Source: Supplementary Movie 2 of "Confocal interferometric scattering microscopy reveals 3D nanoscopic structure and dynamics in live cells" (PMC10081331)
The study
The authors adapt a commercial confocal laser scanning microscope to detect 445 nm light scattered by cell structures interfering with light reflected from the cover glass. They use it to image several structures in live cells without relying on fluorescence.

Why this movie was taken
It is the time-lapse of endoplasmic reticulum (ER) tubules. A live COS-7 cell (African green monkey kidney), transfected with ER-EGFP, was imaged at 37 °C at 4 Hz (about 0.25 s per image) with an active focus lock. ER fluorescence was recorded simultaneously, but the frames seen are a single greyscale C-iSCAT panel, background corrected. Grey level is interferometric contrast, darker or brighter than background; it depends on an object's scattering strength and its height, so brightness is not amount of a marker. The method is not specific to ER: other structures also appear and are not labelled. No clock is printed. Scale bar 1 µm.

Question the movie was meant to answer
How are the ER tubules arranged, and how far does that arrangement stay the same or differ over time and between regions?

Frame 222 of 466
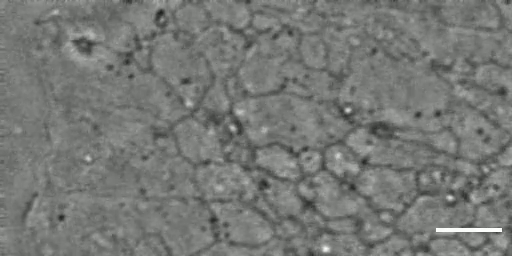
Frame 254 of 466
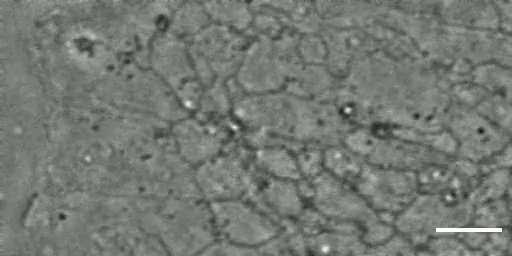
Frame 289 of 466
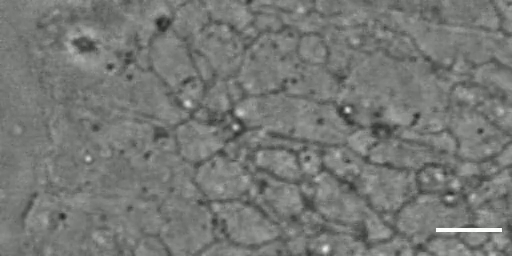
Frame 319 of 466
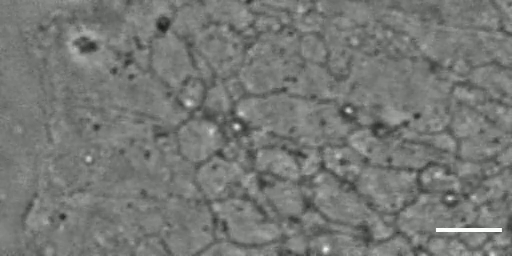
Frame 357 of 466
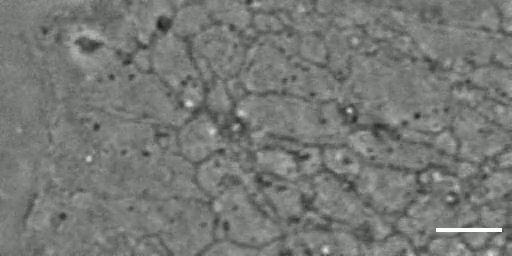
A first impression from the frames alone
The new inner tubule may be one continuous tubule crossing a bright gap, with its contrast reversed by height. Seen: the strand that appears inside the oval mesh by frame 240 has a blunt left end that stays at nearly the same place through later sheets. That end abuts a pale spot already present in frame 1. Around frames 280-293 a short dark process also runs from the particle cluster to the other side of the pale spot, roughly in line with the strand. Known: interferometric contrast depends on height and can reverse over a height change of order 80 nm at 445 nm in cytoplasm. Inference: cluster process, pale spot and strand could be one tubule that arches over or under something at the spot. Alternatively, the pale spot is an organelle from which the tubule was drawn. The notes treat the left end as unresolved and do not mention the aligned process.

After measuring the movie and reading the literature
A bright speck probably hides an unbroken tubule
In one event in one cell, a cell tubule that seems to stop at a pale spot probably runs straight past it, because the spot was there first and, once it fades, the dark tubule shows no gap.

Two tests that would settle this cannot be run: the ER-EGFP channel for these frames and a focus series are not in the movie file. What follows is one event in one cell.

The first reader saw correctly. Inside the large oval mesh a dark strand appears over frames 228-231, with its blunt left end at a pale spot. A short dark process from the particle cluster reaches the other side of the spot, in line with it, and is clear by frames 255-264. Part of the blunt end coincides with a weaker dark band that was already there.

The spot is older than the strand. It is present from frame 1, does not move while it can be tracked, and is as wide as other compact bright objects. In the source figure, taken near the start, the spot is visible while the matching place is dark in ER-EGFP. It was not labelled ER then.

When the strand arrives, the spot darkens by about the contrast of the tubule on either side: -18, -16 and -22 against -16, -19 and -22. With an unbroken dark line, almost no change of the spot itself is needed through frame 309. A reversed, bright tubule should have brightened the spot. Reversal does occur in the ER with this method, but the sign is wrong here.

Some measurements go against my reading. Frames 228-230 show a dimming shaped like the spot rather than a line. For frames 231-309 a real 8-pixel gap, combined with a spot that dims at the same moment, fits as well or marginally better, and simulation confirms that the two cannot be told apart. Another bright spot dips at the same time.

The end of the movie is clearer. At frames 444-450 the spot fades and the line is dark without a break. The loss needed with an unbroken line, 55, matches the spot's original 53; a gap would need 75. Continuity is therefore seen at the end and inferred for frames 226-306; late fusion of two ends remains possible.

Supplementary Movie 5 has one comparable spot that interrupts a dark tubule while ER label continues through it. It supports continuity there, not the cause.

The source paper reports new ER segments and height-dependent contrast, and I found no mention of this crossing. The likely reading is ordinary tubule extension with optical overlap. It is a small caution: a bright object can make a tubule look broken. Contact between spot and tubule is untested.

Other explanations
1. Contrast reversal of one tubule by height (proposed), 0.05. For: Supplementary Fig. 15 shows ER heights of about 0.3-0.9 um and both bright and dark tubules in one plane, so it does happen with this method. Against here: the spot is bright before the tubule arrives, arrival darkens it in all five windows from 231 to 309, and the tubule is dark there in 450-464. It would require the spot to lose nearly all its own brightness at the same moment.

2. Two ends, or a tubule drawn from the spot, with the spot dimming at the same time, 0.15. For: fits as well in 231-309; frames 228-230 are spot-shaped; the first darkening is at the spot, one frame before the strand. Against: needs dimming that happens to equal one tubule's contrast, and joining later.

3. Two tubules that fuse at 444-450: included in rival 2 as its ending; closure is visible to the eye only then. Not excluded.

4. Focus or scan artefact, 0.05. For: (337,155) dips by 13 at the same time. Against: off-path nulls +1 to +4 and (240,112) unchanged; the change persists and follows a line.

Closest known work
Nearest: PMC10081331 (source, opened in passages): same cell; reports new ER segments and height-dependent contrast. Left over: only this particular crossing.

PMC10645962 (opened in passages): iSCAT in COS-7; bright and dark vesicles, time differencing, and overlap of objects as a difficulty. Same principle, but cargo rather than ER tubules.

PMC13194982 (opened, commentary): sign of interference contrast encodes axial position, ER tubules imaged; no overlap case.

PMC8355327 (opened in passages): fluorescence study of ER dynamics, mentions rapid extensions; no interferometry.

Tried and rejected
Difference image as proof of continuity: rejected after fitting, because a gap with coincident spot dimming is degenerate with it. Single-frame dimming at 228 as evidence: rejected, another spot dips too. Spot tracking after frame 250: unreliable. Spot-strand brightness correlation -0.25: uninformative. Second crossing at (337,155): that spot fades without one. First Movie 5 run failed for memory, repeated. Limited searches for an apparent tubule gap from overlap: none found.

